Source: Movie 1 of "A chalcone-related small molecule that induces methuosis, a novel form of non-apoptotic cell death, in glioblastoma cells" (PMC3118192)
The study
The authors look for drug-like small molecules that act on cultured human glioblastoma cells, and examine how a chalcone-like, indole-based compound called MIPP affects the cells' morphology, membrane compartments and viability.

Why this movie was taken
It is part of the basic description of how living cells respond in the first hour or so after MIPP is added. U251 human glioblastoma cells, plated the day before in a glass-bottom dish, were given 10 μM MIPP in phenol red-free medium with 10% serum and kept at 37°C in 5% CO2 on an inverted microscope. It is a single-panel, greyscale, phase-contrast view with no fluorescent marker; brightness reflects optical differences, not a specific molecule. Images were taken every 30 s, covering 13 to 80 min after adding the compound. The file repeats frames (900 frames, about 144 distinct). No untreated control is shown in this movie. No clock or scale bar is visible in the frames supplied, and the scale is not stated for the movie.

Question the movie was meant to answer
What changes, if any, occur at the cell edges and inside the cytoplasm during this period, when, and where?

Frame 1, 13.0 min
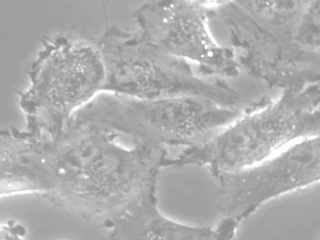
These U251 glioblastoma cells form a patchy, overlapping sheet, each cell spread thin around a thicker centre that holds the nucleus, its dark nucleoli and a crowd of perinuclear granules, probably mitochondria, lysosomes and other endosomal compartments. At their margins, actin polymerisation normally pushes out lamellipodia. Where these lift off the dish they become ruffles, which in other cells can fold back and trap fluid in macropinosomes that then move inward, shrink, recycle membrane or fuse with lysosomes. The experiment asks whether MIPP disturbs this edge activity or the internal membrane traffic.

Thirteen minutes into treatment, the cells remain well spread and attached, with no widespread vacuolation. The rounded-up-looking cell at the free border carries dense, dark folds and fine spikes along its outer margin, consistent with ruffles and filopodia or retraction fibres, whereas the smooth, concave edges around the cell-free gap are probably held under actomyosin tension. Ruffle-like dark folds also mark several other margins. A few cells contain round, phase-bright bodies, two of them in the large cell below the ruffling one; these could be fluid-filled vesicles or lipid droplets, and a single frame cannot tell which. Without a pre-drug frame or control, none of this can yet be attributed to MIPP.

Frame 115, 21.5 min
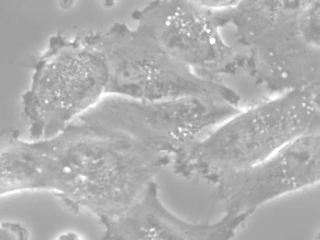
The cells are still actively remodelling their edges, and fluid-filled vesicles are already being added and probably fused. In the ruffling border cell, dark folds rise, move and collapse within about a minute while the outline barely advances, so actin is probably driving membrane turnover here more than migration. By 17 min a round, phase-bright vesicle lies just behind the lower ruffle; it then drifts slowly toward the granular centre, as do fainter ones along the same margin. That birthplace and path favour a macropinosome over a lipid droplet.

Behind the ruffled edge of the gap below the top cell (the upper gap), three or four small vesicles gather from 14 min, touch by 15.8 min and give way to one larger, round vesicle by 16.4 min, the earliest apparent fusion. Small vesicles also become more conspicuous in the top cell and in the two elongated cells, some distance from obvious ruffles; these could be new, or swollen existing endosomes or lysosomes, and a slight focus change could exaggerate them.

Ruffled lamellae closed two small openings between cells and advanced over the upper rim of the cell-free gap beside the large cell (the lower gap), so that rim is protrusive, while its lower edge stays smooth. All cells remain spread. Without a control, MIPP's role is unproven.

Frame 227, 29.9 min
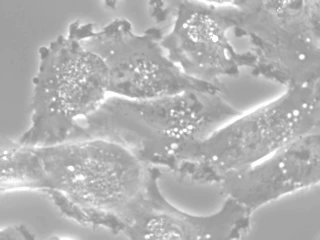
Phase-bright vesicles are now accumulating and enlarging in several cells, fastest from about 25 min. In the lower central cell, the perinuclear speckles become a cluster of distinct round vesicles, roughly doubling in number between 20 and 26 min, and similar clusters sharpen in the top and bottom cells. Larger vesicles also appear just behind the ruffled margin above the lower gap, supporting macropinocytic entry at the edge. In the elongated cell, two adjacent vesicles are replaced between 26.5 and 27.1 min by one clearly larger vesicle in the same place, so fusion probably contributes to the growth, although the joining itself falls between images. The perinuclear vesicles could instead be swollen endosomes or lysosomes; sharper focus may add contrast but would not explain new vesicles.

Edge activity is relocating rather than stopping. The border cell's outer ruffles dwindle to small knobs while folds persist along its upper side, and the large cell below it extends a ruffled lamella from its lower edge. A bright oval body swells at the border cell's inner junction, perhaps a bleb, a large vacuole or fluid trapped between cells. The cells remain attached; MIPP's role is still untested here.

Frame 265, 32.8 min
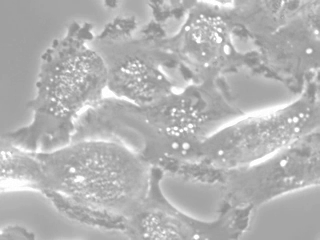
Contractile tension is now winning at several cell contacts while vesicle enlargement continues. Between 29.9 and 30.5 min the cell beside the border cell withdraws the pointed process that overlay its neighbour, leaving a cleft with thick, bright edges. Between 31.8 and 32.3 min, the far end of the elongated cell's taut upper edge shifts just as abruptly, and the straight edge bows inward and thickens. Local adhesions probably failed under actomyosin pull; slow loss of protrusion would not act within 30 s. Both cells remain spread, so this is local release rather than general detachment.

The border cell's oval body has given way to a bright, irregular boundary, which favours an intercellular cleft or thickened edge over a vacuole. Small dark, rounded knobs multiply along its outer margin, so surface activity there has revived.

Behind the ruffled margin above the lower gap, two vesicles have become large, round and clearly separate, with a smaller one beside them, probably macropinosomes swelling or fusing. A small vesicle touches another nearby, then disappears, a possible merger.

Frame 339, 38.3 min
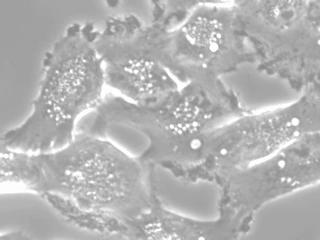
Vesicle fusion now clearly contributes to the enlargement, and one event is caught part-way. In the top cell, the oval peripheral vesicle meets a vesicle of the perinuclear cluster at 34.4 min; the two form one elongated body at 35.0 min and a single, larger round vesicle by 35.5 min, the order expected when two membranes join and tension rounds the product. Behind the ruffled margin above the lower gap, two neighbouring vesicles and a smaller companion stay separate until 36.5 min, then are replaced at 36.7 min by one round vesicle whose profile about equals theirs combined. A similar consolidation enlarges a vesicle at the far end of the elongated cell by 34.4 min. Homotypic fusion of macropinosomes or late endosomes, outpacing the tubulation that normally shrinks them, is a plausible cause. The clusters stay beside the nuclei.

Edge behaviour is local. The border cell loses most of its outer knobs, so their revival was brief, and a cleft opens along its inner contact. The large cell below draws back its upper edge, exposing a gap, while advancing lamella narrows the slit below the top cell. The cells remain spread, so enlargement does not depend on rounding or detachment; without a control, MIPP's role remains unproven.

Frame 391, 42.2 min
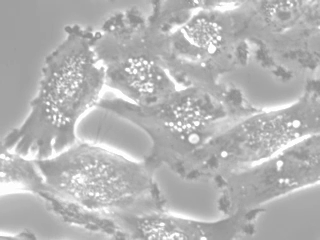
Contractile pull has now broken a thin cytoplasmic bridge. The sheet spanning the cleft beside the border cell persists with a darkening streak until 41.6 min, then is gone in the next image, at 41.8 min. The two openings become one smooth-rimmed gap crossed by fine threads, probably retraction fibres still anchored to the dish. So abrupt a loss suggests that tension or a failing adhesion, not slow loss of protrusion, cleared it. Around the same time, the border cell's lower margin splits further into bright radial folds and a short cleft opens between the large cell and its outer neighbour, suggesting redistributed tension.

Vesicle traffic continues inward. The large vesicle formed behind the lower gap's ruffled margin begins to drift toward the lower central cell's perinuclear cluster, as a maturing macropinosome would, but stays just short of it. In both central cells the number of distinct perinuclear vesicles shows no clear fall, so further fusion within the clusters is not evident over these minutes. The large cell retains mostly fine granules, so the response is uneven. Ruffles above the lower gap break into scattered patches.

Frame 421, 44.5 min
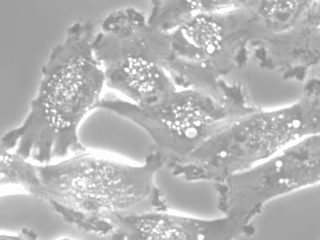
Enlarged vesicles are becoming a feature of the large cell too. Distinct round vesicles replace part of its fine granularity, with about 31 now resolved in its central area against about 18 at 31 min, while the lower central cell's number has not risen over the same time. It therefore fills more slowly than its neighbours rather than being spared. In the lower central cell, the big vesicle reaches the edge of the perinuclear cluster. A small vesicle travels in beside it and joins the cluster's lower row, still separate, so closeness and shared transport do not by themselves bring fusion.

Tension continues to rearrange the large cell's contacts. Its upper edge thickens into a broad bright band from 43.0 min as the cleft beneath the border cell lengthens, suggesting that the margin is pulling back and rounding up. The short cleft beside its outer neighbour meanwhile dims and narrows, and the retraction fibres fade, probably detaching or being withdrawn.

Ruffling persists elsewhere. Folds gather along the upper rim of the lower gap and beside the upper gap, while those above the border cell form a partial ring around a bright pocket, perhaps a circular ruffle capable of macropinocytosis.

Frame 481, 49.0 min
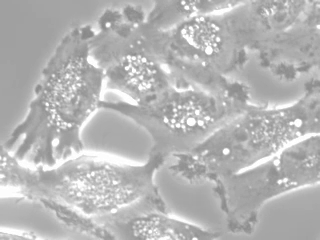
Ruffles appear to be closing into vesicles at three sites, strengthening the case for macropinocytosis. Above the border cell, the bright pocket held in the ring of folds since about 42 min rounds up and sharpens by 46.7 min, and the ring separates into two ruffled patches, one keeping the vesicle. Along the upper rim of the lower gap, the folds gather into a dense rosette; a bright body appears inside it at 46.7 min, several by 47.9 min, and a few lie in and just behind it by 49.0 min. In the border cell's radial folds, one bright slit pinches off by 46.7 min and rounds up, whereas neighbouring slits stay open. It is probably a macropinosome, though fluid trapped beneath the cell is possible.

The lower central cell pulls its largest vesicle fully into the perinuclear cluster by 46 min. The vesicle then looks smaller and brighter, so membrane retrieval or fluid loss is possible, but so is a focus shift.

In the large cell, vesicles become rounder and more numerous as its central body gains a bright lower boundary, suggesting thickening. Near 48 min, the cells at the lower gap's far corner lose contact. The lower cell's tip withdraws while its neighbour ruffles there, so contraction and protrusion still coexist.

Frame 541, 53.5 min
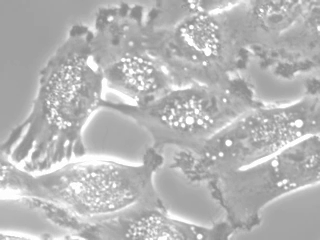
New vesicles are now forming behind an active ruffle, and at least one fluid pocket is shrinking. Along the ruffled upper rim of the lower gap, a round vesicle appears beside the existing large one by 51.2 min, and two smaller ones join by 53.5 min as the large one drifts inward. Birth beside the ruffle favours macropinocytosis, although the closures are not resolved.

In the border cell, the pinched-off oval body dwindles steadily to a speck without reaching the perinuclear cluster. Meanwhile, the radial folds multiply, and a neighbouring slit elongates until 52.7 min, then leaves a rounded body by 53.5 min. A macropinosome could shrink by membrane recycling and fluid loss, but a pocket beneath the tense, folded lamella could simply drain, so my macropinosome reading there is weakened.

The lower cell's withdrawn tip pushes a dark, ruffled lamella back toward its former neighbour, so that retraction was reversible. The perinuclear clusters persist in still-spread cells.

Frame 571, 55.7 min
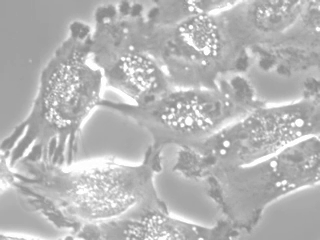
Contractile tension now causes the most abrupt release so far. Between 55.3 and 55.7 min, the large cell's outer arm gives way: its bright upper boundary beneath the border cell disappears, dark streaks are left where the arm had been, and its perinuclear vesicles shift and look finer. An adhesion probably failed under actomyosin pull, with the recoil tilting or thickening the cell, so the finer vesicles need not mean less swelling.

The border cell was already withdrawing. From 54.6 min its lower corner leaves faint threads across the gap, probably retraction fibres, and its radial folds straighten into narrow strands as the slits between them lengthen. These look more like a lamella under tension than macropinosomes forming, which further weakens my earlier reading. Its inner cleft has also lengthened into a continuous opening.

Elsewhere, inward traffic and fusion continue. A vesicle nears the upper central cluster. Behind the lower gap's ruffle, two of the new small vesicles touch at 54.7 min and are replaced by one larger, oval vesicle by 55.3 min, which rounds up by 55.7 min. This product lies close to the large vesicle ahead of it but remains separate.

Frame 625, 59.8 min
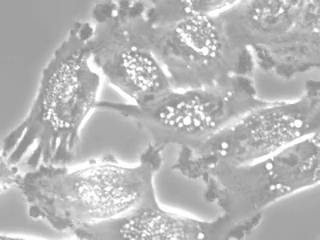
The large cell answers its sudden release by protruding, not by rounding up further. Its freed outer margin carries dense dark folds by 57 min; these become a broad, ruffled lamella pressing up to the border cell's strands by 58 min, then gather into a compact fringe with a round knob by 59.8 min. Small ruffles also rise along its taut upper edge from 56.4 min as the bright band thins. Loss of tension probably permits actin assembly; in neutrophils, raised membrane tension acts as a brake on it (PMC4900667). Its vesicles regain distinct outlines by about 58 min, which supports recoil as the reason they briefly looked finer.

The border cell remains under tension, with its radial strands and long slits still present.

Above it, the vesicle held in a ruffled patch since about 47 min brightens again after dimming near 55.7 min. It has stayed beside the ruffles for more than ten minutes, so inward transport after closure is not automatic. The vesicle nearing the upper central cluster reaches its edge. Behind the lower gap's ruffle, the newly fused vesicle comes up against the large one from about 57.5 min and stays separate, so contact alone does not ensure fusion.

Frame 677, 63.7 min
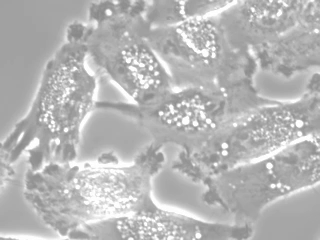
The large cell's renewed ruffling is now followed by vesicle formation in the same lamella, the clearest local link yet between the two. Folds sweep over the freed outer margin from 60.4 min, and a small vesicle lies behind them by 61.0 min. More follow, and by 63.7 min several larger, round ones lie between the ruffles and the perinuclear cluster. Macropinocytosis is the likeliest source, although cup closure is not resolved and some vesicles could have come outward from the cluster. By 62.5 min several small, rounded knobs stand among the folds, either thick ruffles or early blebs.

The border cell's slits shorten and round while its strands grow blunt, dark ends that meet the large cell's ruffles. Lamella is probably refilling between the strands, so tension may be easing there.

At the lower gap's far corner, a thin bright line opens by 60.8 min and widens, until the ruffled cell's edge pulls away from the lower cell within one image, between 63.1 and 63.7 min, another sudden release. Behind that cell's ruffle, the touching pair stays unfused, yet its smaller member takes in a much smaller vesicle at about 62 min, so it remains able to fuse. All cells stay spread.

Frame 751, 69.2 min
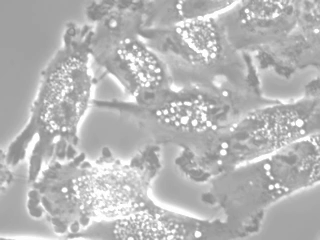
The large cell's freed margin switches from mostly folded ruffles to rounded, smooth-contoured lobes. The earlier small knobs give way to broader lobes from 64.3 min; these reshape within a minute and also rise along its upper edge. They could be blebs, pushed out by cytoplasmic pressure where the cortex detaches, or thick, folded ruffles; phase contrast cannot separate them. By 69.2 min, the upper edge loses its smooth, bright line and the cell body looks brighter, suggesting thickening. Behind the margin, two touching vesicles become one oval vesicle by 67.7 min and a round one by 68.2 min, probably by fusion.

In the border cell, one slit closes as the outer strands merge into one, but the next opens into a long cleft by 66.4 min. My suggestion that tension was easing was therefore too broad.

Above it, the long-held vesicle leaves its ruffled patch and moves inward after 67 min, as a macropinosome would. Between the central cells and the upper gap, a bright crescent swells into a large, pale, round body by 65.9 min, which then shrinks slowly but is still present at 69.2 min, possibly a large macropinosome, trapped fluid or a flattened vacuole. Two small vesicles beside it become one between 65.9 and 66.5 min. At the lower gap's far corner, the lower cell's tip advances along its neighbour.

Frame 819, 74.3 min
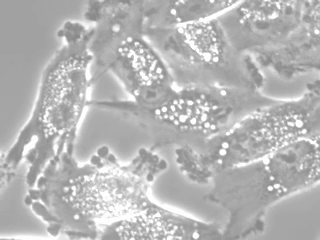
Rounded surface protrusions are spreading beyond the large cell's freed margin, and their rapid turnover now favours blebbing for at least some of them. On its upper edge, a broad, smooth lobe is present at 70.0 min and gone by 70.9; another appears at 72.6 min and collapses by 73.5. Cytoplasmic pressure probably inflates membrane where the cortex weakens, before actin and myosin pull it back; in other cells blebs grow in 10–30 s and retract over 1–2 min (PMC4632591), close to what images 30 s apart can follow. By 74.3 min, the border cell's upper margin carries a cluster of round knobs, and the folds along the upper rim of the lower gap also bead up. Thick, folded ruffles remain possible.

Vesicle formation continues beside this activity. Behind the large cell's lower outer margin, a distinct vesicle appears by 71.8 min and persists, consistent with macropinocytosis.

The pale body between the central cells and the upper gap keeps its rounded form until about 71 min, then shrinks to a small bright spot by 72.6, as draining fluid or a collapsing vacuole would. The perinuclear clusters persist, and the cells remain attached.

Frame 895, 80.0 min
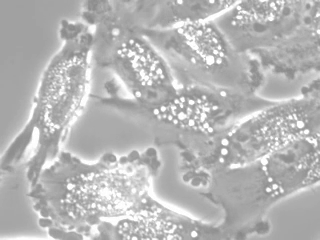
The border cell is pulling into a narrower, more isolated shape: its lower strands collapse into fewer, tighter cords, and its inner edge draws inward and becomes uneven from 79 min. The fine thread to the upper central cell is lost by about 77 min, while the thicker process still reaches it but thins at the tip. Actomyosin tension and weakening contacts probably drive this.

The large cell's outer margin swells into broad, smooth lobes at 76–78 min, then breaks into small knobs and a pointed spike by 80 min. This favours blebbing, although the neighbouring dark folds are probably still ruffles. A new ruffle rises beside the upper central cell's taut edge by 79 min, so actin-driven protrusion continues.

In the large cell, two vesicles touch from about 75 min, keep a two-lobed outline until 77.8 min, then form one oval vesicle at 78.2 min that is round by 79 min. This is probably fusion, delayed some three minutes after contact. Perinuclear clusters of enlarged vesicles persist in attached, still elongated or spread cells. Edge activity and vesicle accumulation therefore coexist to the end, but without a control or cargo tracer, neither MIPP's causal role nor each vesicle's origin is proven.

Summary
U251 cells take up fluid when actin-driven ruffles fold back and close into macropinosomes. These normally move inward, fuse, and shrink as membrane is recycled. In this movie, enlargement outpaced shrinkage. At 13 min the cells were spread, with ruffled margins, fine perinuclear granules and few large vesicles. Vesicles appeared behind ruffles from about 17 min, and perinuclear clusters enlarged fastest from about 25 min. By 38 min most cells held round, phase-bright vesicles. Apparent fusions ran through the whole movie, from 16 to 78 min; the clearest, in the top cell, passed through an elongated body at 35.0 min. Other vesicles drifted from the edge to the nucleus by 46 min. The number of resolved vesicles in the lower central cell levelled off by about 26 min, whereas the large cell filled slowly, until about 60 min.

Meanwhile actomyosin tension probably opened clefts and broke contacts, abruptly at about 30, 32, 42, 55.5 and 63.5 min. The large cell's released margin ruffled again by 57 min and gained vesicles by 61–64 min. From about 62 min small knobs, then broad bleb-like lobes, joined the ruffles. At 80 min the border cell had narrowed, but the cells remained attached and full of vesicles.

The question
The movie answers what, when and where clearly, but cause and vesicle identity only partly. At the edges, ruffles persisted and relocated throughout, contacts retracted, and rounded knobs, brief on the border cell at 31–33 min, spread late (compare 13.0, 49.0 and 80.0 min). In the cytoplasm, phase-bright vesicles accumulated behind ruffles and especially beside nuclei, from about 17–25 min, and were prominent by 38.3 min and retained at 80.0 min. Births near ruffles and inward drift support macropinocytosis, but cup closure was never resolved, so swollen endosomes or lysosomes could contribute. Other work reports that MIPP-induced vacuoles acquire the late-endosome markers Rab7 and LAMP1 but overlap little with lysosomal dyes (PMC4329815). Without an untreated control or pre-drug frames, the movie cannot show that MIPP caused any of this; its companion, at 95–160 min, is also of treated cells. It does not measure viability.

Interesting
First, two vesicles behind the lower gap's ruffle touched from about 57 min yet remained separate at 80 min, although the smaller one took in a still smaller vesicle at 62 min. Elsewhere fusion followed contact within a minute, or after three. Fusion may depend on the maturity of both partners: in amoebae, and apparently in fibrosarcoma cells, Rab5-marked macropinosomes fuse with Rab7-marked ones (PMC8980073), and MIPP is reported to lower active Rab5 and raise active Rab7 (PMC4329815). The persistence is clear; true membrane contact and the cause are uncertain. Image tagged Rab5, Rab7 and LAMP1 with pulsed dextran.

Second, the large cell's sudden release at 55.5 min preceded ruffling, then vesicle formation in the same lamella. Falling membrane tension may lift a brake on actin assembly, as in neutrophils (PMC4900667), and so favour fluid uptake; overall Rac1 activity is reportedly unchanged by MIPP (PMC4329815), so any Rac effect would have to be local. The sequence is clear, but it is one event. Sever an edge by laser in cells with tension and Rac sensors and dextran, with and without MIPP.

Third, smooth lobes joined the ruffles after about 64 min, in several cells. Cortical weakening, membrane imbalance or early stress could explain this. I am moderately confident that some are blebs, because lobes came and went within about a minute, as blebs do elsewhere (PMC4632591). Image membrane and actin markers together every few seconds, inhibit myosin II with non-phototoxic para-nitroblebbistatin, and include illuminated, untreated controls.

